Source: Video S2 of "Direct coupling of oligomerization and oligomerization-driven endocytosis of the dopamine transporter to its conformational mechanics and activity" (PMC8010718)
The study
The authors treat cultured cells expressing fluorescently tagged human dopamine transporter (DAT), normal or mutated, with small molecules structurally similar to the compound AIM-100 (called AIM-100-like, or AL, compounds), and test what these do to the transporter's assembly and its location in the cell.

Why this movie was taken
It follows a DAT mutant lacking amino-terminal residues 1-65 (YFP-HA-ΔN-DAT) in living cells; a companion movie shows full-length DAT. Porcine aortic endothelial (PAE) cells stably express the mutant and are incubated with AL4 (20 µM) at 37 °C. Green is YFP, marking the transporter. Single panel: each frame is a maximum intensity projection of a 3D stack taken by lattice light sheet microscopy, 15 s apart. The printed clock runs from 0 to about 39.5 min; whether clock zero is exactly the moment of AL4 addition is not stated. Scale bar 5 µm according to the video legend (the related figure gives 10 µm for its main images).

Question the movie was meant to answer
Does the distribution of the truncated transporter change during AL4 treatment, and if so when, where and how?

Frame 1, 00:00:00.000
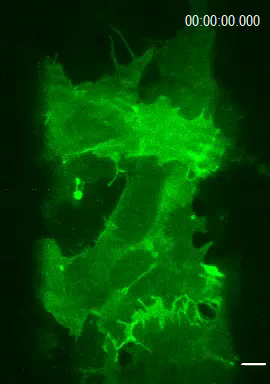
These porcine endothelial cells carry the truncated dopamine transporter mainly on their surface, with no widespread clustering or vesicular accumulation apparent yet. YFP spreads almost continuously over the flattened cells and traces their ruffled margins, thin filopodia or retraction fibres, and the branched, interdigitating protrusions where neighbours meet. Brighter borders probably reflect folded membrane packed too tightly to resolve as much as local enrichment; the projection keeps only the brightest layer at each point, so sheets at clearly different heights do not add up. Cells also differ in overall signal, probably through expression level and thickness. The few bright spots cannot be assigned to endosomes from one frame.

DAT is a twelve-helix membrane protein that uses the sodium gradient, with chloride, to bring dopamine into cells. Its termini are cytoplasmic; the amino terminus carries phosphorylation and ubiquitination sites and, in other work, contributes to conformational control and endocytosis. Two residues lost here, R60 and W63, are needed for DAT to concentrate in filopodia (PMC5511133). In the same cell type AIM-100 drove full-length DAT to oligomerize and enter early endosomes without clathrin (PMC5896956). The experiment asks whether AL4 can still reorganize the transporter without residues 1-65. Clustering would gather the smooth membrane signal into patches; endocytosis would move it into mobile internal puncta. Because AL4 may already be present, this frame is an early reference, not a confirmed untreated baseline.

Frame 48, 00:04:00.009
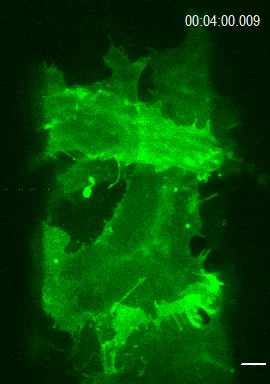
The cells are remodelling their edges quickly, while the truncated transporter stays mostly in the plasma membrane and is carried along with it. Along the lower cell boundary, slender branched protrusions give way within about two minutes to webbed sheets, which then widen into bright, overlapping lamellae. At the upper cell's apex, the long filopodia shorten and membrane fills the space between them, while lobes spread into the central gap. Branched actin assembly probably drives this, Rac and Arp2/3 being the usual route, though actin is not labelled. YFP brightens in these folds, most simply because membrane is packed there more closely than the image can resolve; local DAT enrichment cannot be excluded.

Only a few discrete puncta stand out. One that began near the right-hand cell margin now lies farther inside, largely because that margin advanced around it, so it is weak evidence for endocytosis. Broad transporter internalization is not evident by four minutes. Full-length DAT marks similar ruffles and filopodia in PAE cells without such compounds (PMC5896956), so nothing here requires AL4 to explain the ruffling.

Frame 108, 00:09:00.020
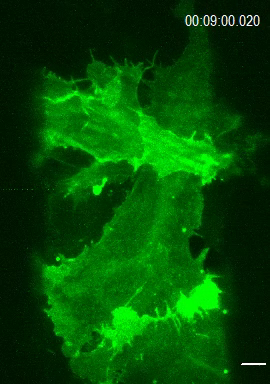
The cells are now pulling some edges back while folding others more tightly, and the truncated transporter still follows the plasma membrane. The smooth lobe that had spread into the central gap withdraws within about two minutes, leaving a ragged, brighter margin. The upper left cell's lower border becomes concave and sharply outlined as the gap beneath it opens, probably under actomyosin tension. Protrusion continues elsewhere: fine processes at the lower boundary give way to a broad sheet, and new lobes and short filopodia form at the upper apex. A long process below the upper junction lengthens, forks, then disappears by nine minutes.

The right-hand ruffle closes its holes and becomes a compact, intense mass, most simply through stacked membrane, though transporter clustering there remains possible. Across the flat cell bodies YFP stays diffuse and puncta remain few. One persistent punctum shifts only about a micrometre, giving no sign of directed long-range transport. Widespread endocytosis is still not evident.

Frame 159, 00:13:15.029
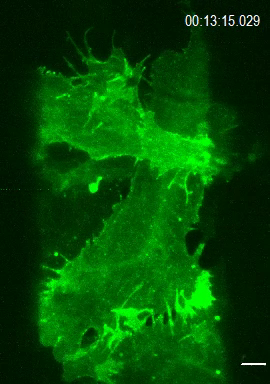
The cells are now exchanging folded sheets for fingers, and the truncated transporter still moves with the membrane. At the lower junction, the central fold opens into ribs and loops by about ten minutes, then the compact right-hand mass shrinks as slender processes appear beside it. Because its brightness falls as it unfolds, stacked membrane remains the better explanation than a stable transporter cluster. From about eleven minutes the upper cell's apex grows long, curved filopodia, and the bright bridging cell extends a process over its neighbour that later branches. The pale upper right cell instead spreads a rounded lobe. Local switching between branched and bundled actin would probably produce both forms.

Fine puncta become somewhat easier to see toward the end, mostly in the lower cell and only slightly in the central one. They could be small surface clusters, early endosomes or membrane tips, which a projection cannot separate. A much brighter, elongated body jumps several micrometres between images in changing directions over the central cell from about 9.25 to 11 minutes, reaches the cell margin, then is lost. That erratic path fits a loose membrane particle drifting over the cell better than an endosome. Most YFP remains diffuse, so any redistribution is slight.

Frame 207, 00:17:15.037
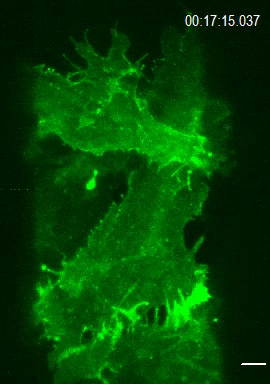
The truncated transporter is becoming slightly more punctate in places, but most of it remains spread through the plasma membrane. In the upper left cell, a smooth ridge running from the apex into the cell body lengthens by about 14.5 minutes, then breaks into a row of beads and small loops from about 15 minutes. A dorsal fold or overlapping cell edge coming apart would probably do this; local clustering or early endocytic uptake is also possible, since the beads stay near the former ridge. Fine dots across the lower cell are no clearer at the end.

The membrane keeps remodelling. At the upper apex, broader lobes fill in between filopodia, while the lower left margin turns from smooth to ragged, suggesting retraction. Along the lower junction, gaps widen between strands still bridging the cells, and the bright central folds thin. Diffuse YFP dims somewhat, which bleaching could explain without transporter loss.

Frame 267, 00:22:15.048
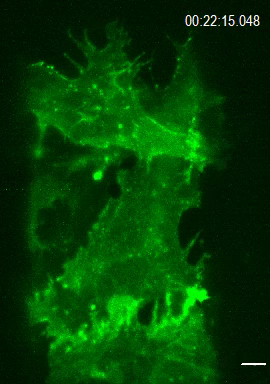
The truncated transporter is now collecting into discrete puncta, most clearly in the upper left cell. The beads along its former ridge round up into brighter spots by about 19 minutes, and from about 20.5 minutes similar spots and short curved elements lie scattered across the cell body. This spread away from the ridge weakens my earlier view that a separating fold explains the beads, and makes endosomes, some perhaps tubular, more likely. Surface clusters remain possible because depth is lost in the projection. The central cell shows far fewer spots, the lower cell mostly faint ones, and much YFP stays diffuse, so the response is partial and uneven between cells.

The edges keep remodelling. The pale upper right cell withdraws its lobe from about 18 minutes, and the retreat speeds up after 20, leaving a concave margin with beaded fibres, while the upper left cell's lower corner draws into a tethered tail. Along the lower junction, crossed strands merge into a broad fold by 22 minutes, while the compact mass opens into ribs.

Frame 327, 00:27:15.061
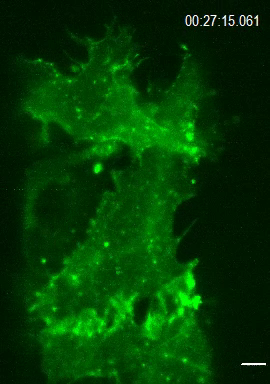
The truncated transporter may be entering the endocytic route in the central cell too, though modestly. A bright punctum leaves the lower junction and moves inward by roughly 11 µm in about 2.5 minutes, in steps of up to 4 µm per 15 seconds with pauses between, then almost stalls from about 24.75 minutes. If it is one spot throughout, stepwise travel in one direction fits an endosome carried intermittently on microtubules better than a fixed surface cluster. A loose surface particle remains possible, since similar bright bodies appear in the open space beside this cell at about 25 minutes. In the upper left cell, curved elements persist until about 26 minutes, then give way to separate spots, perhaps tubules fragmenting or a fold breaking up. Much YFP stays diffuse, so the surface pool is not emptied.

The edges keep exchanging forms. The rounded fold at the lower junction splits into ribs, while the fringe beside it fills into a sheet by about 24.75 minutes. The right-hand mass first extends a strand upward, then spreads a web. The tail of the upper left cell shortens, indicating retraction.

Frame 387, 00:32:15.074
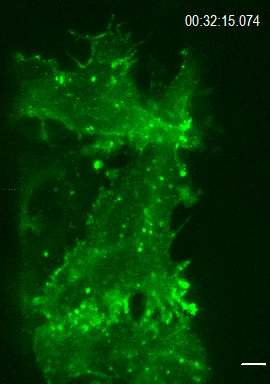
The truncated transporter is now gathering into puncta in the central cell as well, so the redistribution is no longer largely confined to the upper left cell. From about 28 to 29 minutes, bright spots multiply along the central cell's long axis and persist, well away from its ruffling edges; the bridging cell gains spots from about 30 minutes, and the lower cell is dotted too. Endosomes filling with internalized DAT would explain this best, and would mean residues 1-65 are not strictly required; surface clusters and AL4-independent uptake remain possible. The punctum that had stalled in the central cell reverses, moving about 5 to 6 µm back toward the lower junction before it is lost near 31 minutes, so its earlier run was not a one-way trip into the cell.

In the upper left cell, a row of separate spots lines up near the outer margin by about 29.5 minutes and draws together within a minute of 30.5. The clump begins to divide again by 32 minutes, so tethering or crowding fits better than fusion.

Diffuse YFP still covers every cell, so much transporter probably remains at the surface. Along the lower junction, broad folds break into finer ribs and grains, which may mix membrane tips with vesicles. The central cell's right margin extends a bulb-tipped process and a small lobe.

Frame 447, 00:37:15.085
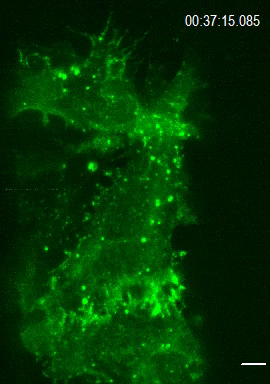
The truncated transporter is now concentrated in more numerous and more prominent puncta in every cell in view. In the central cell they extend along the long axis toward the upper junction; the bright bridging cell, smooth for most of the movie, becomes studded with them; and fine dots become clearer in the lower cell and the dim left-hand cell. One bright spot near the central cell's right margin steps back slightly, then runs about 5 µm along the cell's length between 33.25 and 33.75 minutes and slows. If it is a single spot, this second burst-and-pause movement strengthens the endosome reading, while another spot lower down barely moves. In the upper left cell, the row of spots again draws into two large ones by the end, probably through endosomes clustering. Diffuse YFP dims but persists, so surface pool loss cannot be separated from bleaching.

Membrane at the upper apex folds into a boxy loop by 33.75 minutes that does not shrink, so there is no sign of macropinocytic uptake. At the lower junction, sheets largely fill the central gap, and the lowest bulb on the right separates and fades.

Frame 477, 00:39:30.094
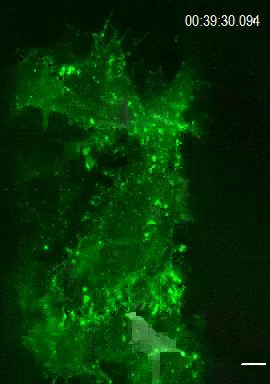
The truncated transporter ends the movie in two pools: prominent puncta and persistent diffuse surface YFP. In the upper left cell, the two large spots spread into a row, regroup and spread again by 39.25 minutes, as reversible tethering would allow. Most large puncta in the central cell hold their places to within about 1 µm; one steps out by a little over a micrometre at 38.25 minutes, returns, and steps the same way again after 38.75. That is tethered jitter, with no directed transport.

Beside the central cell, a rounded body about 2 µm wide becomes a ring by 38 minutes, with one bright spot left on its rim, placing DAT in its limiting membrane. It could be a vacuole or a surface bleb. The lower junction's folds split into narrower ribs, and the central cell's right lobe retracts.

The last frame's blocky damage prevents any reading of change there. Overall, faint dots gather from roughly 10 to 15 minutes, then prominent puncta from about 19 minutes in the upper left cell and 28 minutes in the central cell. Residues 1-65 are therefore not required for this redistribution; linking it to AL4 needs an untreated control.

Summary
DAT is a plasma-membrane transporter that recovers dopamine using the sodium gradient. Endocytosis can remove it from the surface, and in other work its amino terminus helps regulate that step. Here DAT lacking residues 1-65 starts almost continuous over the cell surface. Until about 13 minutes it mainly follows the plasma membrane as sheets, folds and filopodia interchange, probably through actin remodelling, and bright ruffles most simply reflect tightly packed membrane. Faint dots appear from about 10 to 15 minutes, mainly in the lower cell. In the upper left cell, a ridge breaks into beads from about 15 minutes, and scattered puncta are clear by 20.5–22 minutes. In the central cell puncta multiply from about 28 minutes, the bridging cell follows from about 30, and by 37 minutes every cell in view carries them. Two apparent burst-and-pause movements, at about 22–25 and 33–34 minutes, suggest some puncta are endosomes carried on microtubules, but the first spot later turns back, and loose bright particles also drift over these cells. Diffuse YFP dims but persists, so DAT ends in two pools. Bleaching may explain some dimming.

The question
Yes, the distribution changes, but the movie answers the question only partly. When: faint dots from about 10–15 minutes, prominent puncta from about 19, increasing to the end. Where: most clearly first in the upper left cell, later along the central cell's long axis and in the bridging cell, with smaller dots in the lower and dim left cells. How: diffuse surface DAT becomes partly punctate, probably through endocytosis; with AIM-100, full-length DAT in these cells enters early endosomes and stays there (PMC5896956). Clock 0 and 9 minutes show mainly surface signal; 22:15 and 32:15 show the two stages. The damaged 39:30 frame adds little. In the companion movie, full-length DAT in AL4 also becomes punctate, but gathers into a dense group beside the nucleus by about 17 minutes; with one field each and an uncertain addition time, the two speeds cannot be compared. A commentary on this study reports that amino-terminal truncation enhances oligomerization and endocytosis driven by these compounds, perhaps by favouring an inward-facing transporter (PMC8100069). Residues 1-65 are thus not required for this redistribution, but AL4's role here needs an untreated control, because loss of filopodial targeting, seen in amino-terminal mutants, is reported to ease DAT endocytosis by itself (PMC5511133). Surface clusters and bleaching remain limitations, and oligomerization cannot be read from these images.

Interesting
1. The upper left cell forms prominent puncta roughly 8–10 minutes before the central cell, and the brightest, bridging cell is among the last. Expression level, membrane tension or endocytic capacity could set this delay; a bright surface may also hide early spots. The difference is fairly certain, its cause unknown. Test: score many cells against YFP level, with vehicle controls.

2. Puncta in the upper left cell gather, spread and regroup between about 30 and 39 minutes, after curved elements give way to spots. This could be endosomes tethering reversibly and tubules fragmenting. Confidence is low to moderate, because a projection can make separate spots seem to meet. Test: track them in 3D with surface-labelled HA, Rab5 and EEA1 markers, and nocodazole.

3. A DAT-bearing round body beside the central cell, tailed at clock 0, persists, loses its tail by about 25 minutes and later looks ring-like. Its early presence favours a tethered bleb or migrasome-like remnant over an AL4-induced vacuole. Confidence is moderate. Test: label with tetraspanin-4, add a fluid-phase dye and image by correlative electron microscopy.

